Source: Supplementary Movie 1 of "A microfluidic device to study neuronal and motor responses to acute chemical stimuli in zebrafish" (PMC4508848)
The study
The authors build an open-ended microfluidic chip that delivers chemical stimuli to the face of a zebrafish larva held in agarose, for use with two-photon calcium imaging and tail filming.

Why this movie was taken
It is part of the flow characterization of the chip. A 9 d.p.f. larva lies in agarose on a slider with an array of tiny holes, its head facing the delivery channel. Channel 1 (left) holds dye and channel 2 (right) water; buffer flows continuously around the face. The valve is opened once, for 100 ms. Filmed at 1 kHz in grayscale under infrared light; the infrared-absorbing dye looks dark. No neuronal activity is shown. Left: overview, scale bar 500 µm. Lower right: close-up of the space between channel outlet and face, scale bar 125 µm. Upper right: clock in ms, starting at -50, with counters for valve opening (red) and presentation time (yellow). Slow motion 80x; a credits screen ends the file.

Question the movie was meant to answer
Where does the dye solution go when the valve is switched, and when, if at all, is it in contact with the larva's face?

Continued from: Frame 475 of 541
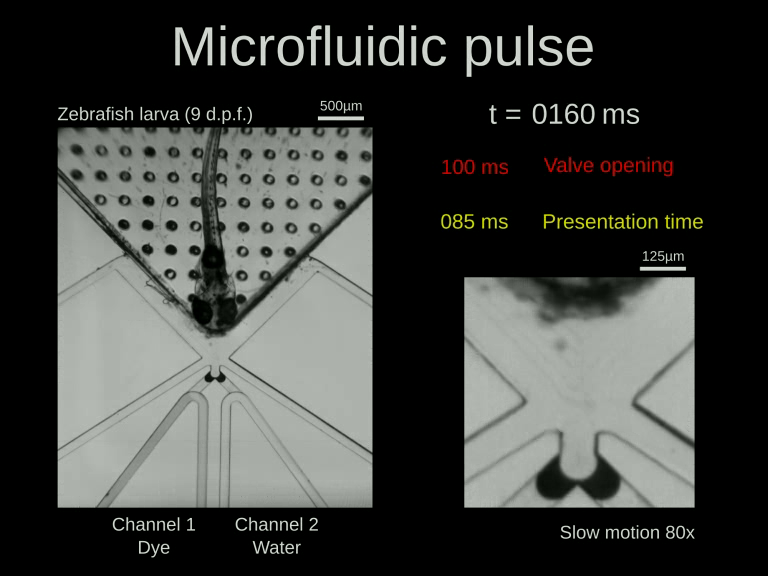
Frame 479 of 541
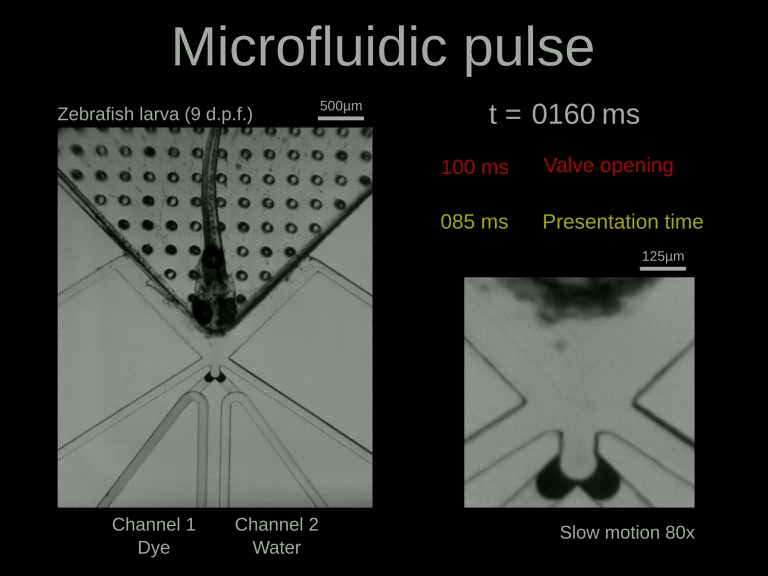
The larva shows no further change, because the clock stays at 160 ms and no new time is recorded. The whole screen, lettering included, dims evenly while the snout edge, gap and outlet keep their relative contrast, so this is still the fade-out and not dye returning to the face. The unmoved head and trunk therefore add nothing about a delayed response, and the observed washout still ends at 160 ms.

What has been recorded is a dye pulse reaching the dark edge at the snout. Whether it dosed the skin or its receptors goes one step beyond that, since agarose or mucus could lie between.

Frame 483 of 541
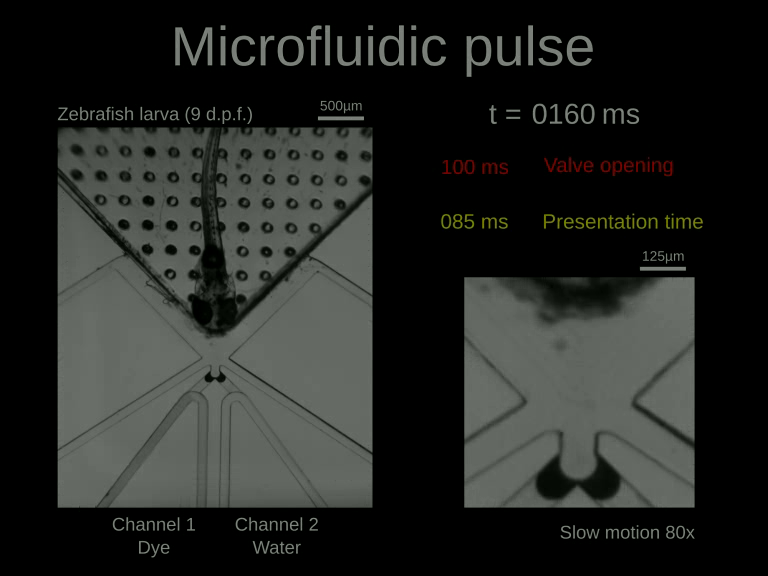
The larva and the fluid around it show no further change, because the clock stays at 160 ms and the movie is still fading out. Lettering and picture dim together, no new dye stream appears in the gap and the outer arm of channel 1 stays filled, so this is neither a second pulse nor a movement by the animal. The record of washout, and of the larva's unmoved head and trunk, therefore still ends at 160 ms.

How long the stimulus lasted depends on the level that matters. The authors' count of 85 ms fits the time above roughly half strength, whereas weak dye stayed before the snout until filming ended. A sensitive receptor could thus see a longer stimulus than an insensitive one, which this movie does not test.

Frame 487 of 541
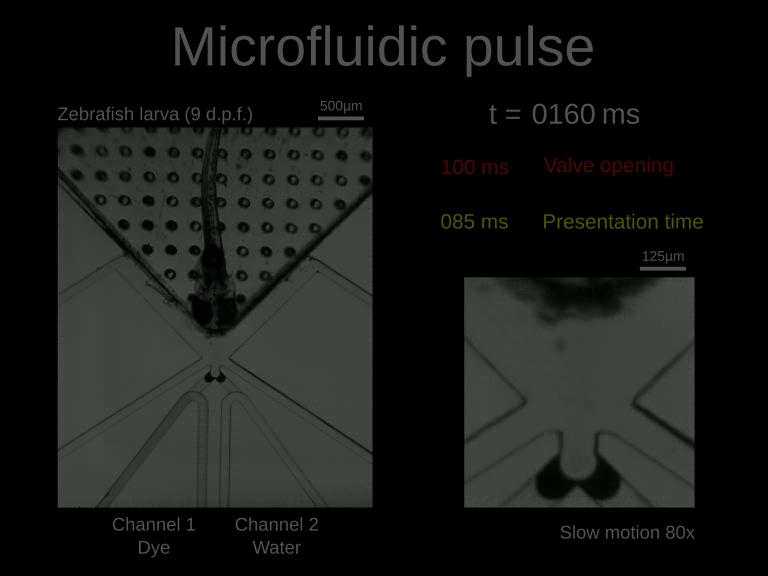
The larva and its surrounding fluid show no further change: the clock stays at 160 ms, and animal, chip and lettering dim together as the movie fades out. No second stream appears before the snout, and the unmoved head and trunk add no new evidence about a response.

How much stimulus could remain at the skin depends on what covers it. A small molecule would escape a still film of about 3 µm in roughly 10–20 ms, so a film that thin would soon follow the falling level in the fluid outside, while a thicker layer could still hold some from the pulse. The dye cannot show which applies, because the layer over the receptors is not resolved.

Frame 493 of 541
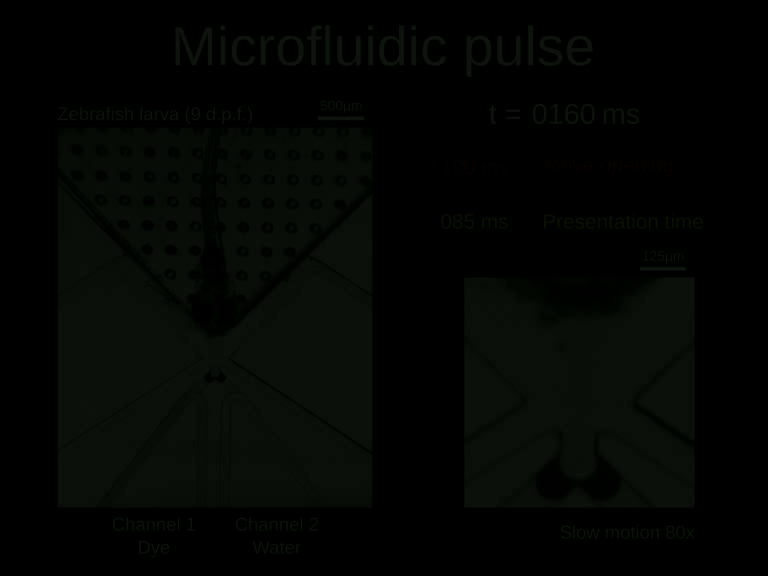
The larva and the fluid around it show no further change: the clock stays at 160 ms, and the fade-out has now nearly reached black. The head and trunk remain as silhouettes in the same posture, which adds no evidence about a response because no new time is recorded. So little contrast is left that a faint dye thread at the snout edge could no longer be recognised, and the blurred, blocky shading in the gap is probably compression of a dark picture and not returning dye. The evidence for washout therefore rests on the earlier, bright frames up to 160 ms, where the stream had gone and only a weak residue was left in the gap.

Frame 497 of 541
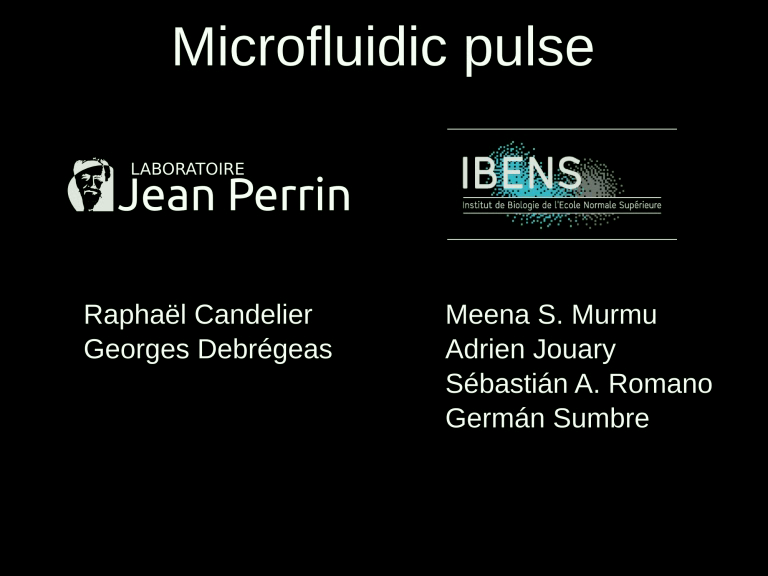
The larva is no longer on screen. The picture has faded out completely and the credits have replaced it, so the biological record ends at 160 ms, and nothing here bears on the animal's behaviour or on the fluid around it.

The movie's question can be answered for this one pulse. Dye left the outlet as a narrow stream and crossed the buffer to the dark edge at the snout, where contact was counted for 85 ms, beginning about 32 ms after the valve command. Buffer then removed most of it and pushed back into channel 1, but a weak, broader residue of about a tenth of the plateau darkness was still in front of the snout at the end. For a sensory experiment, neural or tail latencies should therefore be timed from arrival at the snout. A single pulse in one larva cannot show how reproducible that delay is between pulses or between animals, and whether any receptor detected the fluid remains untested.

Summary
The larva is held with its snout facing a stimulus outlet while, according to the study, buffer flows past its face. The dye shows where fluid goes, not what receptors detect. From -50 to 0 ms, dye stayed in channel 1, where its inner arm was diluted to about half strength, probably by buffer pushing back through the outlet, and the snout was bathed in clear buffer. The valve counter ran from 1 to 100 ms. The inner arm filled with undiluted dye from about 16 ms, dye entered the outlet at 25 ms and crossed the roughly 0.3 mm gap by 32 ms, far too fast for diffusion. Counted presentation began at 33 ms. The core of the stream darkened mostly within 10 ms, then changed little, while the stream widened from about 15 to 35 µm over some 30 ms and only slightly thereafter. After the command ended, the stream persisted until about 108 ms, then withdrew into the outlet as flow reversed. Counting stopped at 85 ms of presentation (clock 117 ms), with dye near half strength. The inner arm of channel 1 then became diluted again. A pale band before the snout kept fading but was still about a tenth as dark as the plateau near 160 ms. The visible head and trunk never moved, but the tail tip was out of view and agarose may have restrained the trunk.

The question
Dye went straight from the outlet across the gap as a tapering stream and met the dark edge at the snout near the midline, with only a very faint skirt to each side. Contact was counted from 33 to 117 ms, which fits the time above roughly half strength; weak dye remained longer. The movie answers path and timing clearly for one pulse in one larva: frames 1–153 show no contact, 215–217 arrival, 279–351 sustained contact, 383–385 the end of counted contact, and 447–475 incomplete clearance. It answers contact with the face only partly, because agarose or mucus could separate dye from skin, and the counter is the authors' annotation. Whether dye reached olfactory pits or any receptor is not shown.

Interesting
First, the core of the stream is only about 35 µm wide at the snout, whereas the eyes are a few hundred micrometres apart. Midline skin and mouth receptors may therefore get more stimulus than the paired olfactory pits. But the weak residue fans out to over 100 µm, so the pits might get a late, dilute dose; that is a guess. Fluorescent dye imaged in depth, with calcium imaging of both olfactory epithelia, would test it.

Second, the opening lag (about 32 ms) is nearly twice the closing lag (17 ms). Part of the opening lag is spent refilling the diluted arm and outlet, while closure is helped by buffer pushing back. If the difference is fixed, short pulses would lose proportionally more dose. In the study's second movie, 50 ms openings are reported to give about 25 ms of contact, which agrees. Repeated pulses of several durations, in several larvae, would test it.

Third, no head or trunk movement followed valve switching or dye arrival. Flow changes may be too weak to trigger escape, but I am unsure, because agarose could hide movement and filming ended at 160 ms, whereas the study reports tail responses about 500 ms after citric acid pulses begin. Water-only pulses with a freed tail and neuromast calcium imaging would separate mechanical from chemical responses.

